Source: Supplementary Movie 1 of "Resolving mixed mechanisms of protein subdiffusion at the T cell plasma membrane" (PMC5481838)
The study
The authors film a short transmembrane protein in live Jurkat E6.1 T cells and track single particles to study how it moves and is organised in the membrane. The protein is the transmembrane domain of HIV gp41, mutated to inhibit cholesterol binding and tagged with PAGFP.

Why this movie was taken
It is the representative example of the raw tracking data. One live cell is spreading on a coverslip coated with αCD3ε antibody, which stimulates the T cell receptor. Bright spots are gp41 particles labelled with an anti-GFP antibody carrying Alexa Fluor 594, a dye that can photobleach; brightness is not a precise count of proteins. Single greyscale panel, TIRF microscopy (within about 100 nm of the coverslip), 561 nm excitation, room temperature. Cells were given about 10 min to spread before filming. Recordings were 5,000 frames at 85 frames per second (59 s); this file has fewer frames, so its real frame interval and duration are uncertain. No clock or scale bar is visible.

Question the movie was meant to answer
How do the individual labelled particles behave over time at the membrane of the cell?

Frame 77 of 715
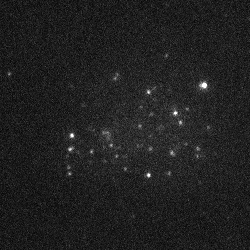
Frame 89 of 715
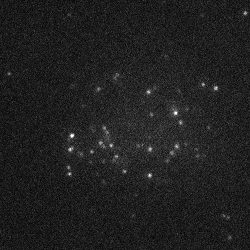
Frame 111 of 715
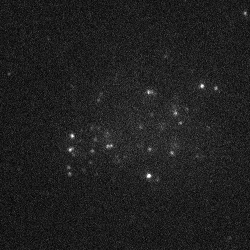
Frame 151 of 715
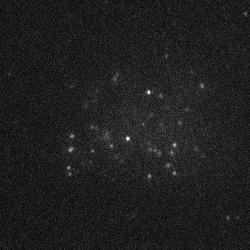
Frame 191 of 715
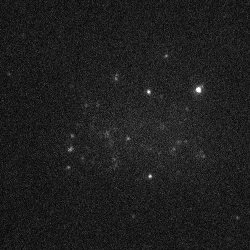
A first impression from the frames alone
Flashes at the margin stay intense while the rest of the labelled population fades. Seen: compact signals near frames 77, 191, 388 and 510 are among the brightest in the whole field, and those at 191 and 510 remain very bright although the fixed top and left particles have lost much or all of their signal. Inference: a complex resident in the evanescent field should also bleach with exposure, so repeated late flashes suggest label kept largely outside the field between visits, such as an aggregate in the medium, a vesicle, or a flap of upper membrane dipping down. Earlier notes gave held multi-dye complexes equal weight; the sustained peak brightness counts somewhat against them. A very heavily labelled complex that is mostly dark would bleach slowly and remains possible.

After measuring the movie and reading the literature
Late bright flashes at one cell-edge patch
At one small patch near the edge of one spreading T cell, a bright labelled spot appeared and vanished 11 times over three episodes without the steady dimming of stationary spots, perhaps because the label spends most of its time just above the thin lit layer, which was not tested directly.

What is missing comes first: there is one movie, one cell and one site, and no measurement of height, membrane or free antibody. The flashes are seen; their cause is inferred.

Most stationary particles under this T cell fade, with time constants of 93-310 file frames. At one patch near the upper-right edge, a compact spot instead comes and goes: 11 visits in three episodes between frames 191 and 537. Because flashes clip the 8-bit scale, I fitted their unclipped flanks: about 7100 at frame 191, 5100 at 375, 6700 at 501, 5000 at 537. Visit peaks show no decline (slope -0.0002 +/- 0.0007), and frame 501 retains 94% of frame 191, where fixed-spot bleaching predicts 4-37%. This is not equally strong under every cut: including weaker signals at the site gives slow decay, only about two standard errors from the slowest fixed spot. Frame 77 is an arrival that stays and bleaches, and bright flashes cease after frame 541.

Strong transients do gather here, in 9 of 19 events, or 4 of 10 by a strict rule, while the best other patch has 3. But lasting brightness is not unique: an interior source also ranks among the strongest late signals. The flasher's positions spread over 10 pixels, so it is not a fixed blinking point, yet it moves little within a visit.

The reading I prefer, at about even odds, is a bright particle held near the patch and carried in and out of the evanescent field, bleaching mostly when lit. Microvillus tips in T cells do move vertically on these scales (PMC4361759). Successive antibody aggregates landing on a sticky patch remain a serious rival, since three episodes could be three arrivals. Evidence on a dipping membrane sheet is mixed: a neighbouring spot stays lit while the flasher is off or dim, but the fitted intensity of a resident spot rises with the flasher (Spearman 0.66), which may be real co-movement or spilled light. Collective dye blinking is unlikely. A vesicle cannot be told from a surface protrusion.

All eight figures of the source paper were opened. Fig. 1b appears to map this cell and plots tracks at the same place, without time or intensity; the passages and supplements examined do not mention flashes. The location is therefore in print and the intermittent behaviour is not. It is a small instance of known TIRF and microvillus physics, useful mainly as a caution that two-dimensional tracks at such places may include vertical motion.

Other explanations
1. Fresh antibody aggregates visiting a sticky patch (23%). For: a new bright object landed there at f77 and isolated spots appear outside the cell; three episodes are few enough for three arrivals. Against: three washes; clustering of 9 of 19 events; similar peaks. Not excluded.
2. Particle moving sideways along steep membrane in and out of a contact island (10%). For: detections elsewhere also form patches. Against: short steps within visits.
3. Upper membrane dipping as a sheet (10%, raised after the check). For: the resident spot's fitted intensity follows the flasher (Spearman 0.66, p 0.0005; mean 1012 on, 730 off), though light spilling from the flash in the fit could cause this. Against: neighbour B stays on at f525-535 (about 2100 in 5 of 6 samples) while the flasher is off or dim in all of them.
4. Many dyes going dark together (5%). A dark complex would also bleach slowly. Against: fixed-spot plateaus near 500-800 and 1400 imply many dyes per flash; positions shift up to 10 px.
5. Display, focus or repeated-frame artefact (2%): no repeated frames; drift at most 0.3 px in 300 frames. Clipping hides true peaks.

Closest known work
PMC4361759 (opened): TIRF of T lymphocyte microvillus tips; vertical fluctuations about 67 nm in 1 s, slower submicrometre motion, neighbouring spots moving independently. Same: local vertical motion with small lateral shifts read from intensity. Different: bulk membrane dye, non-adhesive surface, modest fluctuations. Left as new: near all-or-none flashes of a labelled particle at one edge patch that outlast basal bleaching; one instance only.
PMC5481838 (source, opened): tracks at the site, not the flashes.
PMC8222282, PMC8587899, PMC4285862 (search listings only): microvilli, 3D synapse topography, TIRF guide; not opened.

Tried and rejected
Refutation tests from stage one: decay equal to fixed spots (not met at visit level, f191-537, but threshold-dependent); identical positions (not met). f77 as a flash (rejected). Repeated frames, drift (absent). My first clustering p of 1e-15 treated frames as independent and is withdrawn; merged events give 1e-7 to 0.001. My earlier transient definition was dim in at least one, not all, of three neighbours. Glow between flashes: inconclusive. Frame interval: 5,000/715 = 7.0 suggests 82 ms per file frame, arithmetic only. Searches on vesicle flicker, antibody aggregates and collective blinking found no close match.

